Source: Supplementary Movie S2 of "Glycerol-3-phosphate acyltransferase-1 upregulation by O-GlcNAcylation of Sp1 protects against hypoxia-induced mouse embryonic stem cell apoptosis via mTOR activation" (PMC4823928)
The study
The authors grow mouse embryonic stem cells (line ES-E14TG2a) in normal or low oxygen (gas with 2.2% O2) and test how oxygen level, glucosamine (used to raise O-GlcNAc, a sugar modification of proteins) and lipid metabolism bear on the cells' survival.

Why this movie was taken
It belongs to the live-cell imaging of colonies, in which colony area was measured over time. The paper compares a normoxic control, hypoxia alone, and hypoxia with glucosamine (10 µM). There are three movies and their captions do not name the conditions; from the order this one is probably hypoxia alone, but that is not certain. Single panel, differential interference contrast (no fluorescent marker, no colour code), in a chamber with controlled temperature and CO2. The methods state one image every 10 min over 48 h, but the file has 192 frames, so the exact interval and span are unsure. No clock or scale bar is visible in the frames supplied.

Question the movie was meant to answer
How do the size and appearance of the colonies behave over time in this culture condition?

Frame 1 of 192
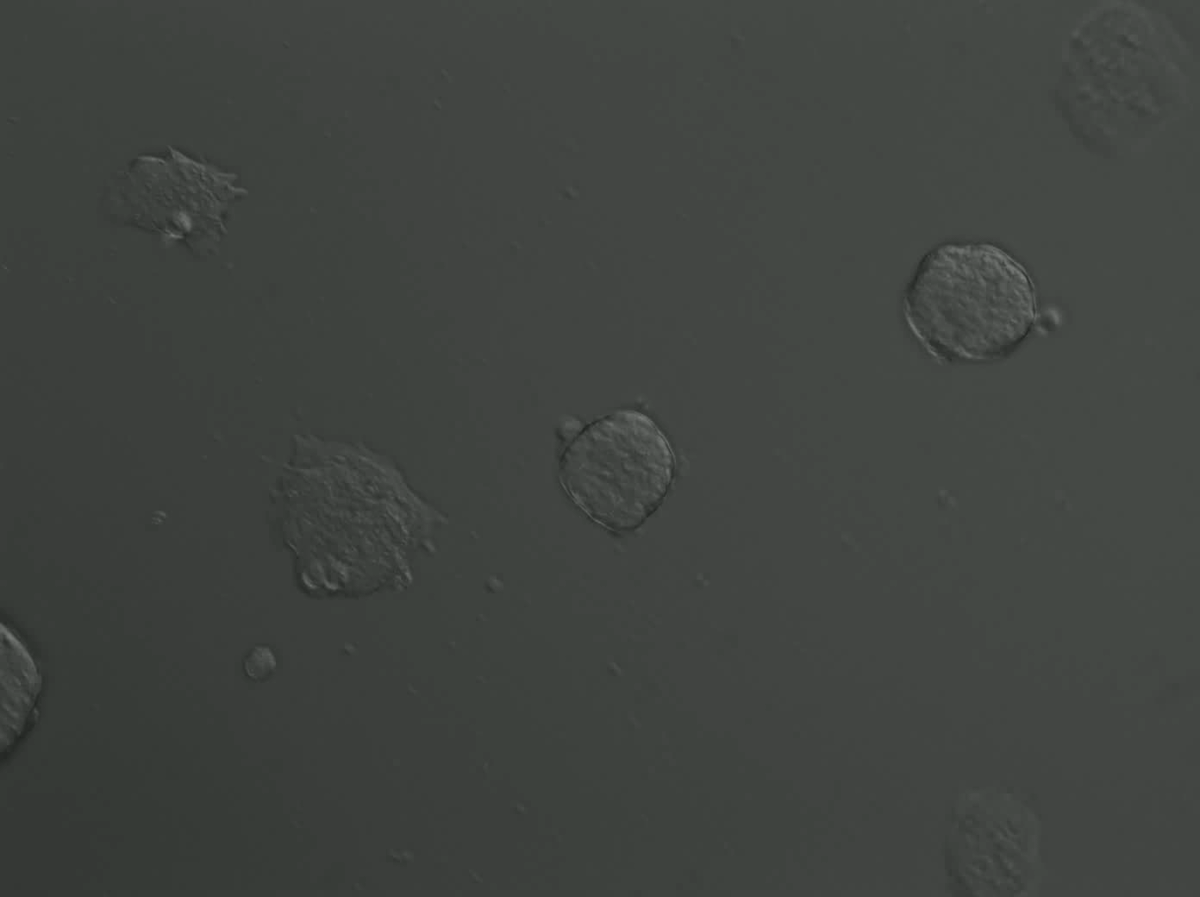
Mouse embryonic stem cells grow as clonal colonies: each cell divides fast, and daughters stay together because E-cadherin junctions hold them while integrins grip the substrate. The balance between these adhesions sets colony shape. In other work, tight cohesion gives the domed colonies typical of naive pluripotency, whereas flat, spread edges often accompany priming or early differentiation, though shape alone does not prove either. Colony area therefore reflects division, death and spreading together. The experiment asks how this balance holds up, probably under 2.2% oxygen alone. Low oxygen generally stabilises HIF-1α and shifts cells toward glycolysis, and the study links survival to O-GlcNAc and lipid metabolism, neither of which DIC can report.

At the start, the culture is sparse and already mixed. Two colonies near the centre are compacted, their cells packed so closely that individual borders are hard to trace inside a smooth, sharp rim. Two others have spread flat, with ragged margins where edge cells extend pointed protrusions onto the substrate. A few small round bodies sit beside colonies, perhaps loosely attached, dividing or dying cells; one frame cannot distinguish these. No colony is visibly breaking up, and ample free substrate leaves room for expansion.

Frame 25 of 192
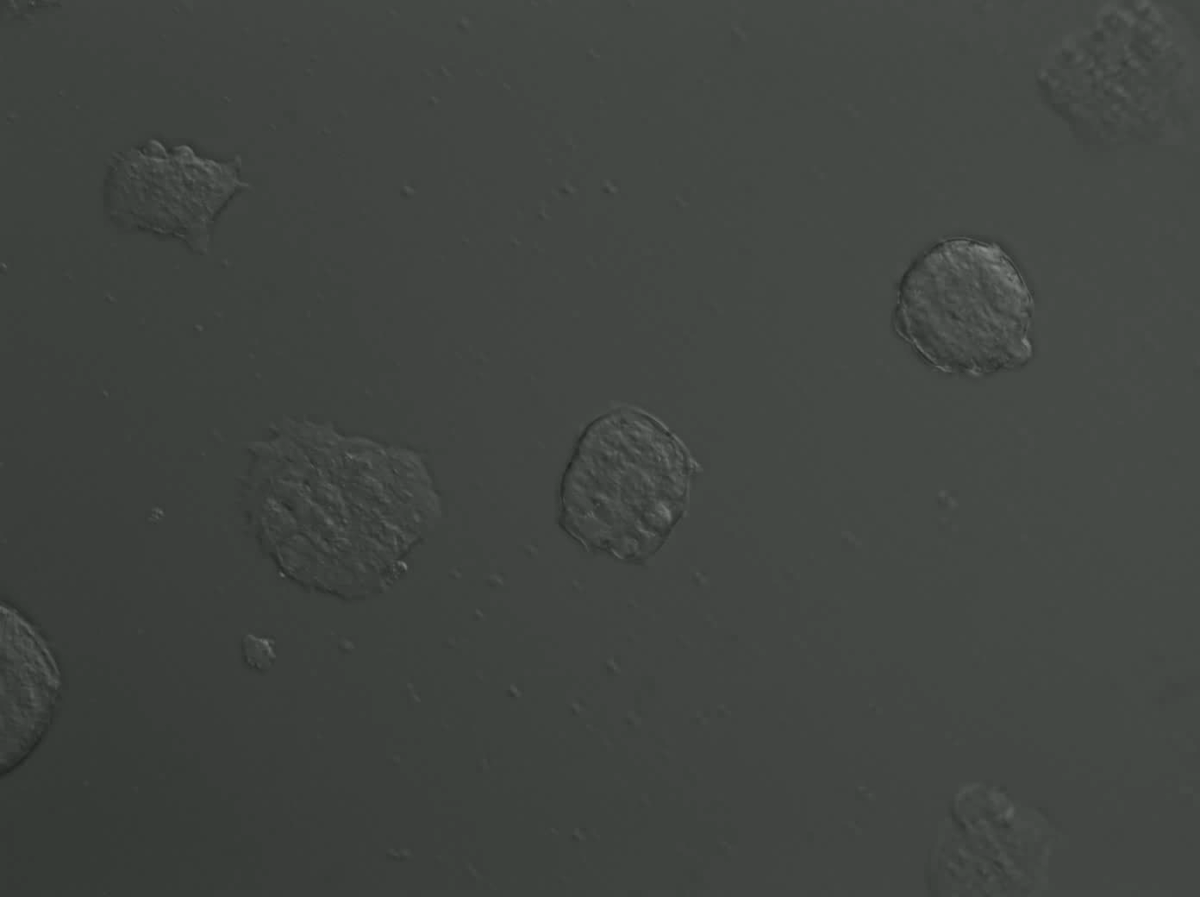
The colonies are holding together and enlarging, so early in this culture gain from division and spreading outweighs cell loss. The central compact colony and the large spread colony both grow clearly, the central one to roughly 1.3 times its starting area and the spread one by a fifth to a third. The central outline becomes less taut and rounded cells show through its lower part, so it is probably flattening as well as proliferating. If the interval was 10-15 min, this is 4-6 h; at the 11-14 h cycle reported for mouse ES cells in serum medium [PMC6541595], division alone could give about this gain in a flat sheet, though a dome would need some spreading too. The other compact colony widens modestly and stays domed.

Rounded cells appear and vanish along the spread colony's edge. This fits mitotic rounding and re-spreading, although blebbing or shed cells could look similar. The small ragged colony reshapes its protrusions with little net gain. The round bodies beside both compact colonies disappear early, by rejoining or detaching. The isolated round body keeps a smooth outline for about 15 frames, then abruptly bursts into several lobes within one frame interval and draws back into a small irregular clump. Such violent blebbing is what a cell or small clump entering apoptosis typically does, but DIC alone cannot prove it.

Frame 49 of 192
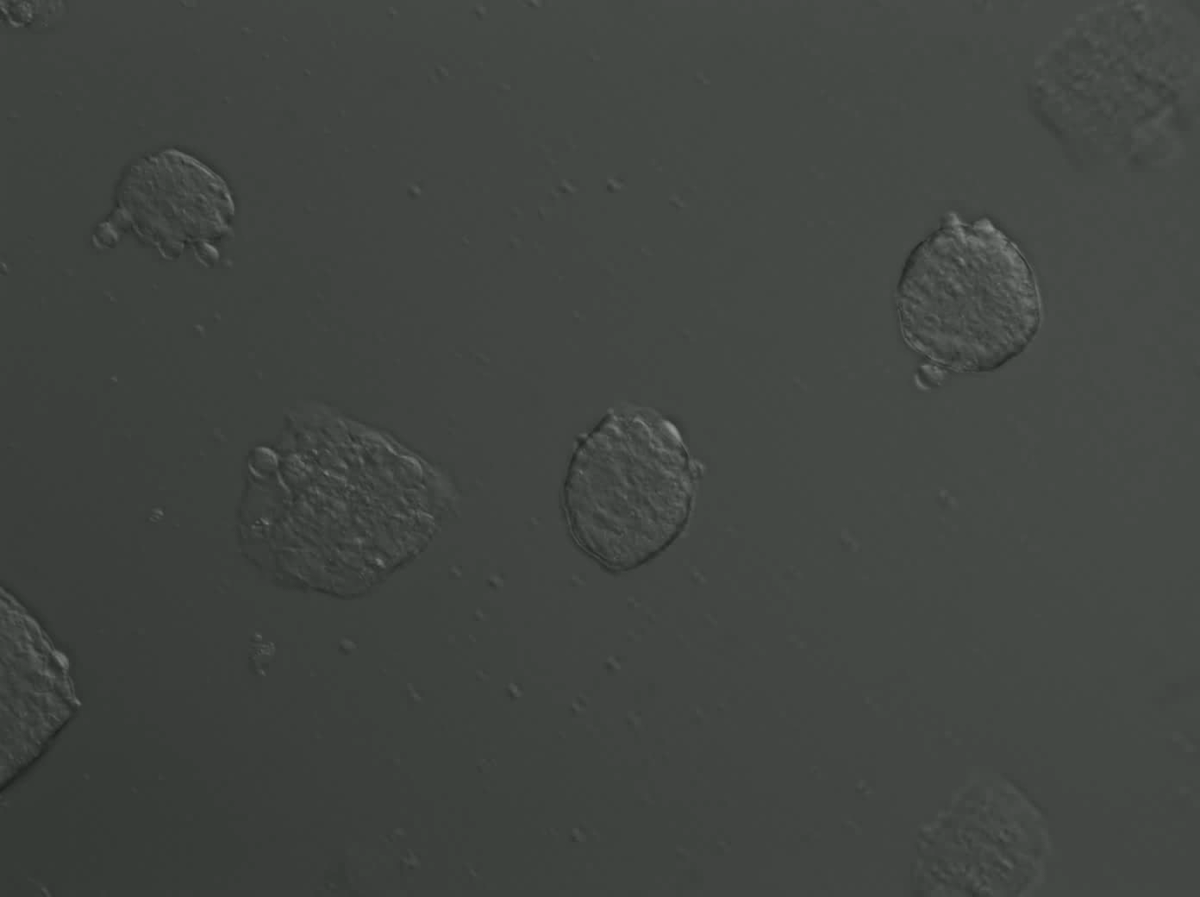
The colonies stay cohesive, but the two that grew fastest now expand more slowly and cells at several margins begin rounding up. The central colony gains only about a tenth and regains a tight rim, so the flattening I inferred earlier did not continue. The large spread colony gains 10-15%, extending thin edges on parts of its margin, and the outer compact colony enlarges by a similar fraction while staying domed.

The small ragged colony changes most: it first withdraws its pointed protrusions into a smooth oval, then abruptly becomes rounder and smaller, with round cells hanging from its rim. Cortical actomyosin tension and cell-cell adhesion are probably overcoming its grip on the substrate. Late in the interval, round bodies also appear on the spread and both compact colonies. Mitosis, blebbing or extrusion of stressed cells could each explain them; earlier buds on the outer compact colony came and went within a few frames, so rounding need not mean death. The isolated clump that had blebbed, however, breaks into granular fragments that stay where they are, consistent with a cell or small clump dying.

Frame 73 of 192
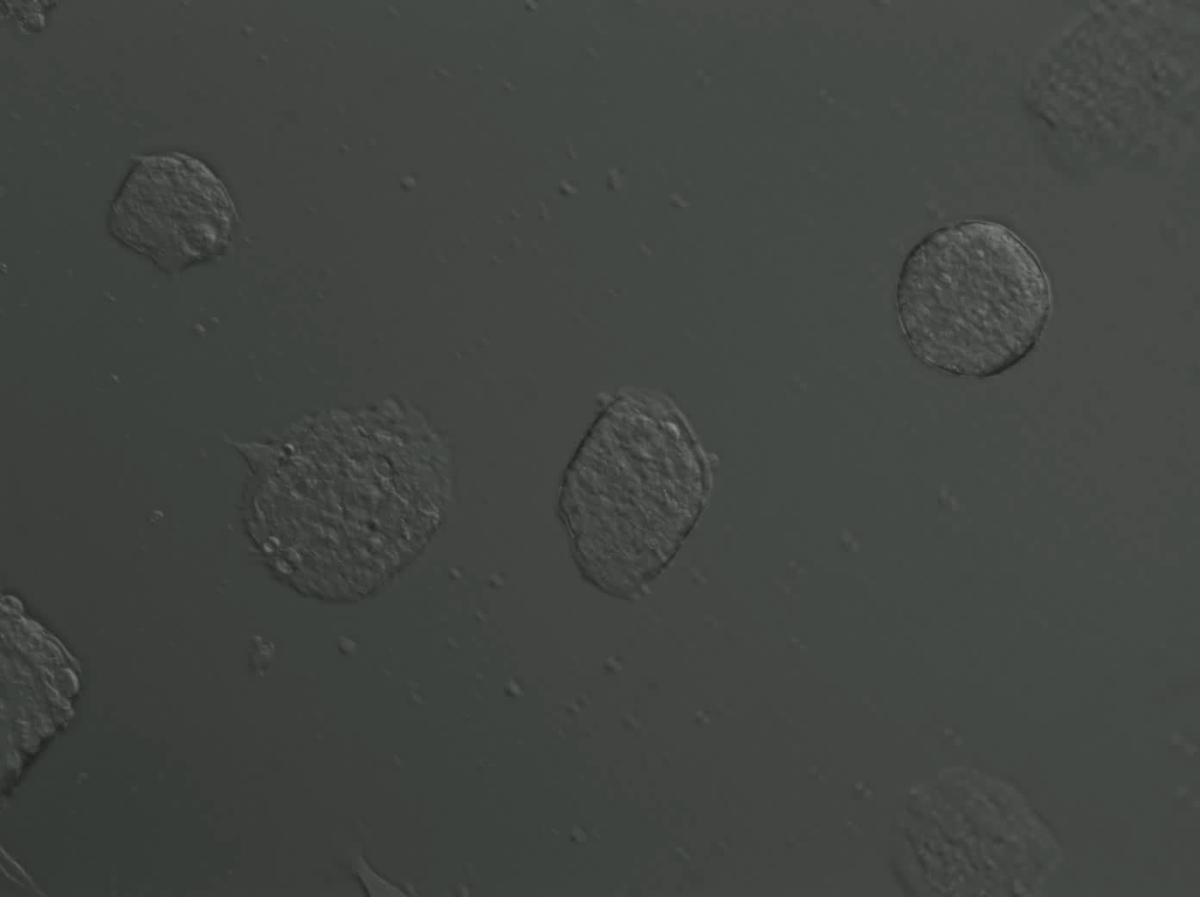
The colonies recover their smooth margins and expansion resumes, so the rounding at the end of the last interval was mostly transient. Within the first few frames the rim bodies on the small and outer compact colonies disappear, by re-spreading, rejoining or detaching. Rounding and recovery within about one to one and a half hours fits mitosis or a brief burst of blebbing. The coincidence in two colonies hints at a shared trigger, but the outer colony had already budded and recovered on its own more than once, so chance is enough to explain it. The small colony regains angular, attached edges, so its earlier loss of grip was temporary.

The central colony grows steadily to about 1.3 times its area, with thin fringes at both ends; the flattening I said had stopped has resumed, probably alongside division. The outer compact colony enlarges slightly and stays round, its cohesion still dominating. The spread colony gains little area, but one edge cell holds a pointed protrusion, and small round vesicles late at its margin may be local death. Isolated elongated cells appear at the field's lower edge, probably migrating in; DIC cannot show whether they have differentiated.

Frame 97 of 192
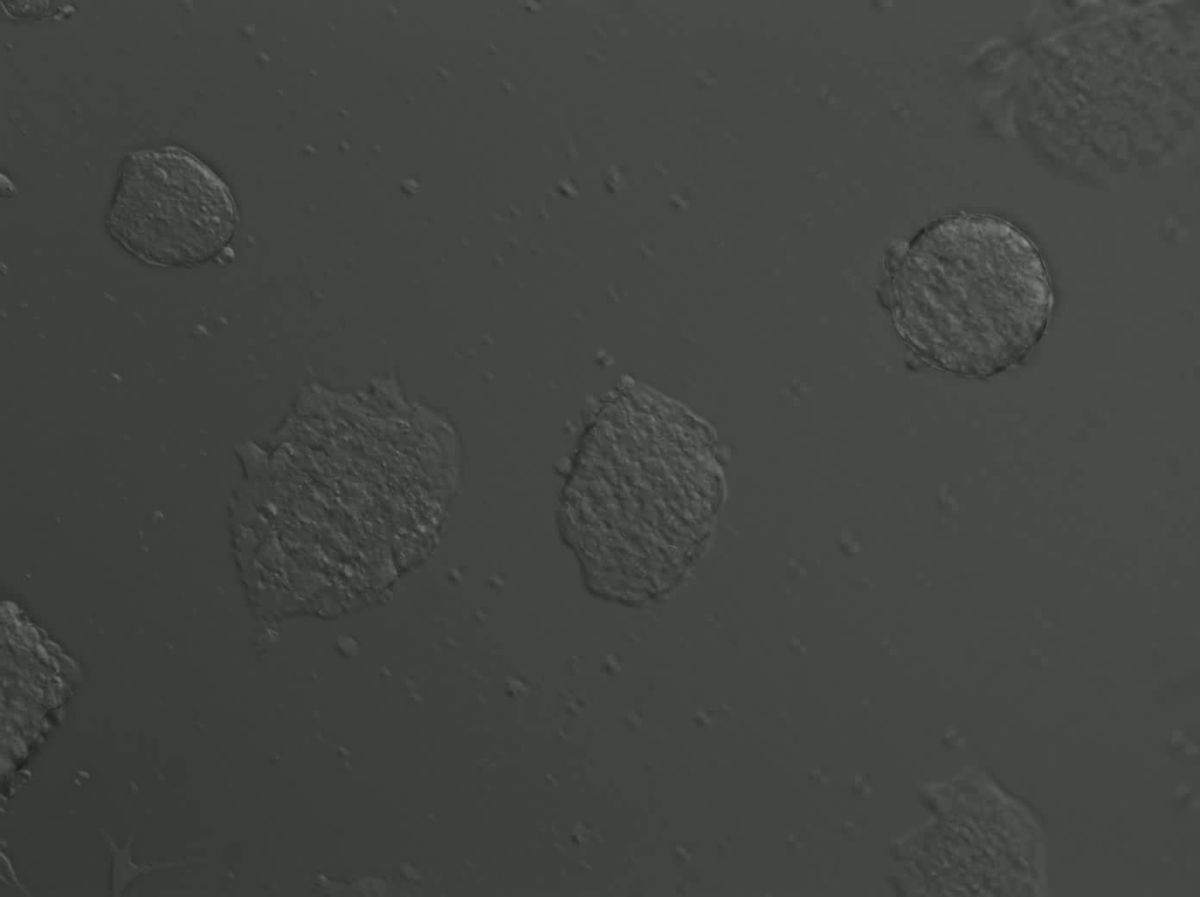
The colonies keep growing as cohesive sheets or domes, but their edges now behave differently. The large spread colony expands most visibly, by more than a quarter, as its smooth margin becomes thin and angular; edge cells are probably pushing out actin-driven lamellae on integrin contacts while division adds cells behind them. The round vesicles on its margin are no longer evident, which weakens my suggestion of local death there.

The central colony gains about a fifth. Small round bodies persist at one tip; another body comes to lie just clear of it, but it is not seen to bud off, so it may be drifting debris rather than a shed cell. The outer compact colony gains only about a tenth: rounded lobes bulge from one side, largely retract, then bulge again. Such reversibility favours blebbing or mitotic rounding over irreversible death, though DIC cannot separate them. The small colony again exchanges angular edges for a smooth rim with little net growth, so tension and cohesion probably still restrain its spreading.

Single cells become more active. In the lower field one cell repeatedly spreads into a thin granular patch and draws back into a compact shape as it crawls, a star-shaped cell moves in near it, and elongated cells begin to leave the edge of the out-of-focus colony.

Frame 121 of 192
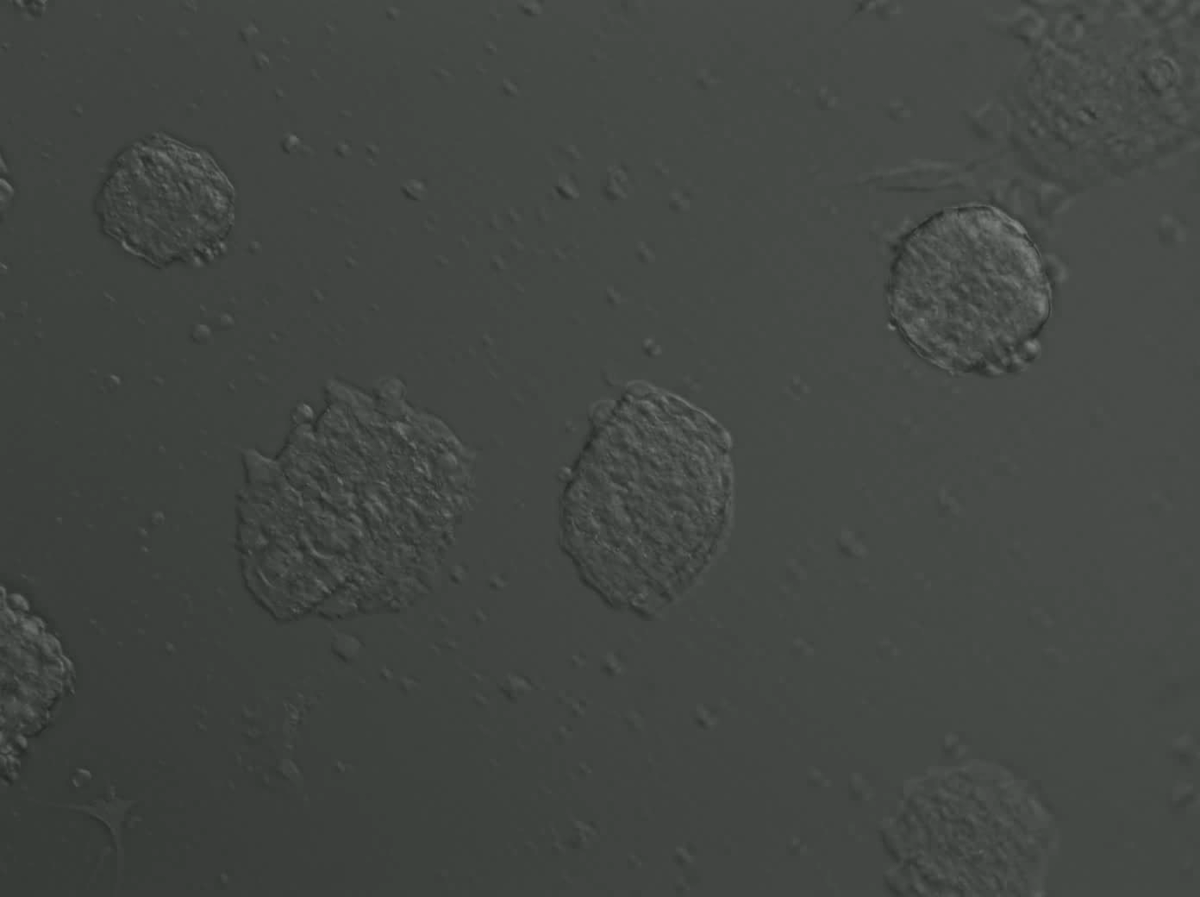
Colony growth slows while the margins keep remodelling, so division and spreading now only slightly exceed retraction and loss. The large spread colony gains only about 5%: its thin lamellae pull back in places, leaving a notched, lobed edge, probably as actomyosin tension overcomes local grip. The central colony still enlarges slightly and its tip becomes smoother. The small colony gains modestly, and its rim becomes knobbly with rounded cells. The outer compact colony hardly grows; its bulges subside on one side and reappear elsewhere around the rim, supporting blebbing or cell rounding without colony breakdown.

Individual cells move more freely. Beside the out-of-focus colony, angular cells round up, then spindle-shaped cells extend over the substrate, suggesting detachment or division followed by migration, possibly with differentiation. Another elongated cell crawls from the lower field toward the spread colony, alternating between a spindle and a thin, granular patch, and ends in the patch form. Because it has already come back from that state within this interval, the patch is more likely a thinly spread cell than remnants of a dead one. A star-shaped cell near it moves slowly, then stays spread on several thin processes. No loss from the colonies is clear, and they remain cohesive.

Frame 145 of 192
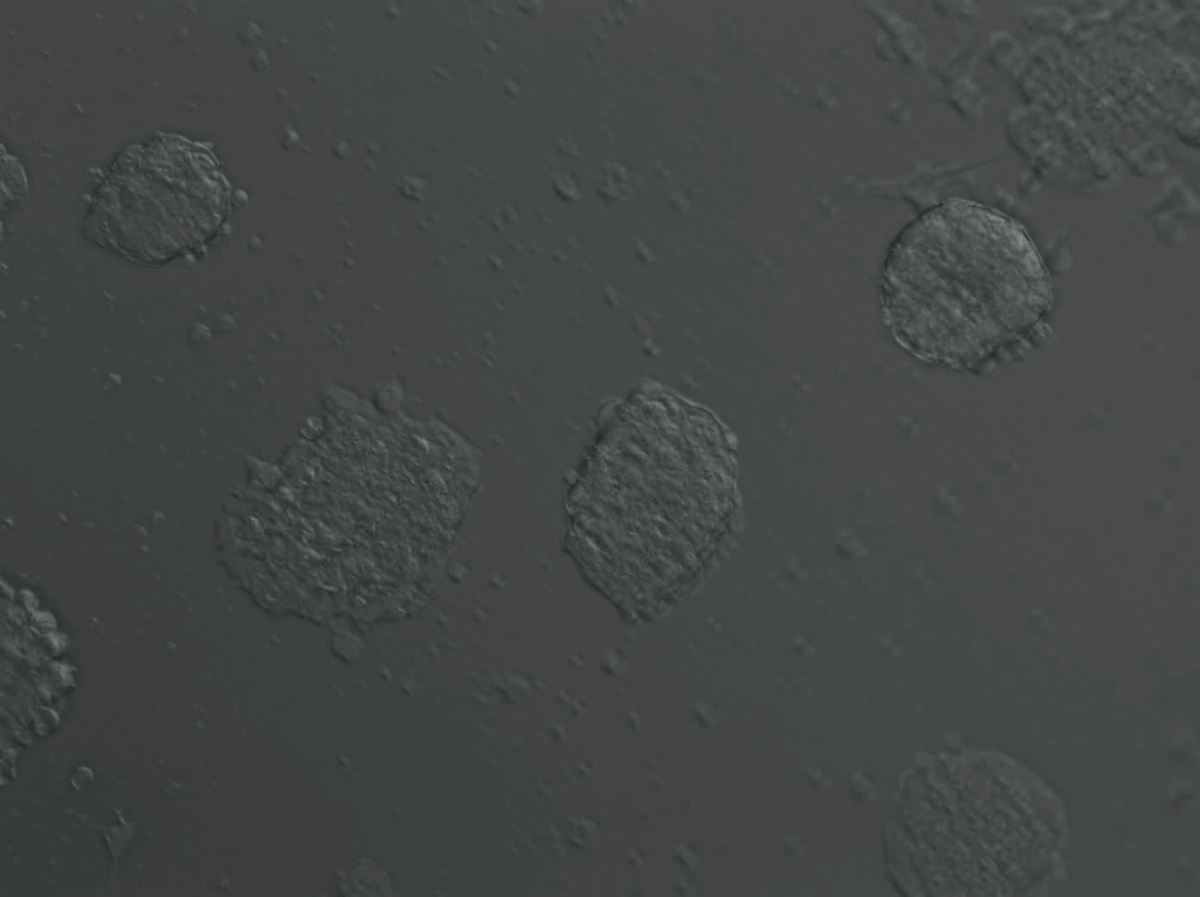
The colonies still expand only slowly, and the gain is clearest where edges re-spread. The cells of the large spread colony fill several of the earlier notches and push a broad, thin margin outward, raising its area by 5-10%. New actin-driven lamellae probably restore grip there, with division contributing an unknown share. The small colony gains about a tenth and becomes more angular as round bodies collect on its rim, which could be mitotic, blebbing or shed cells. The central colony gains only a few per cent. The outer compact colony keeps its dome with little change in size: rounded cells along one side come and go, while those on the opposite rim persist without the colony breaking up.

The thinly spread lower-field cell gathers itself back into a long spindle within a few frames and crawls away, flattening and drawing in again as it goes, so the granular patch was indeed a living cell. The star-shaped cell nearby stays spread for most of the interval, then begins to shorten its processes. Spindle cells beside the outer compact colony extend processes towards the neighbouring out-of-focus colony, around which further elongated cells spread. They may be differentiating, but shape cannot establish that.

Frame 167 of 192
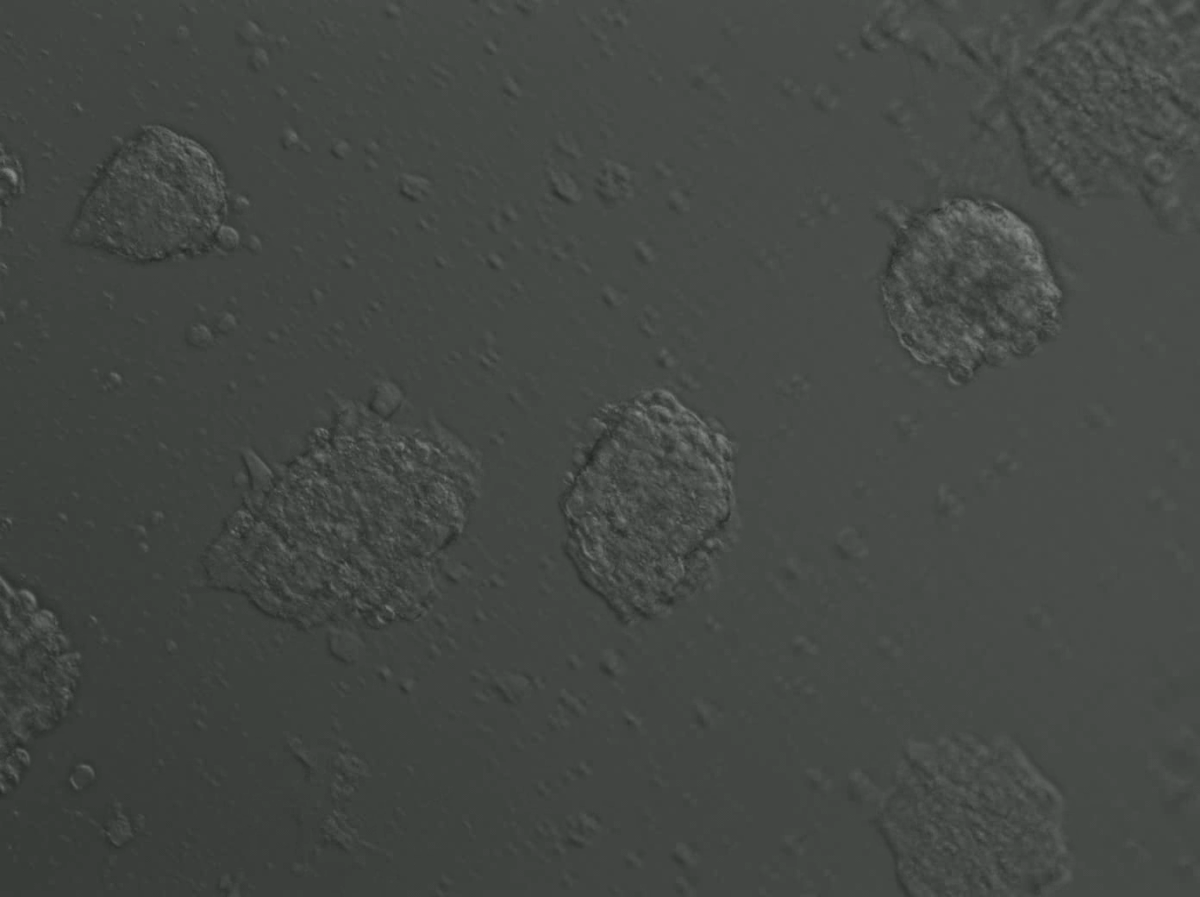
Colony growth has nearly stalled: the colonies stay cohesive, but contraction and cell rounding at their margins now largely offset division and spreading. The large spread colony loses part of the broad margin it had regained. One side pulls inward and becomes notched while the opposite end stretches to an anchored corner, probably because actomyosin tension pulls against the few contacts that still grip. The small colony is the last to gain, by a few per cent, and shows the same balance, becoming a smooth teardrop with one attached point; most rim bodies vanish, but a larger round one remains beside it.

The central colony gains no area as rounded cells line more of its rim. The outer compact colony turns knobbly, with a persistent new bulge, while its neighbouring spindle cells withdraw their long processes. Persistent rounding may mean growing stress, but mitosis or blebbing remains possible.

Two lone cells in the lower field now diverge. The star-shaped one pulls in all its processes over about ten frames and condenses into a compact granular clump that no longer moves, probably a dying cell. The elongated one spreads, crawls and thins into irregular granular patches, as it did before when it proved to be alive.

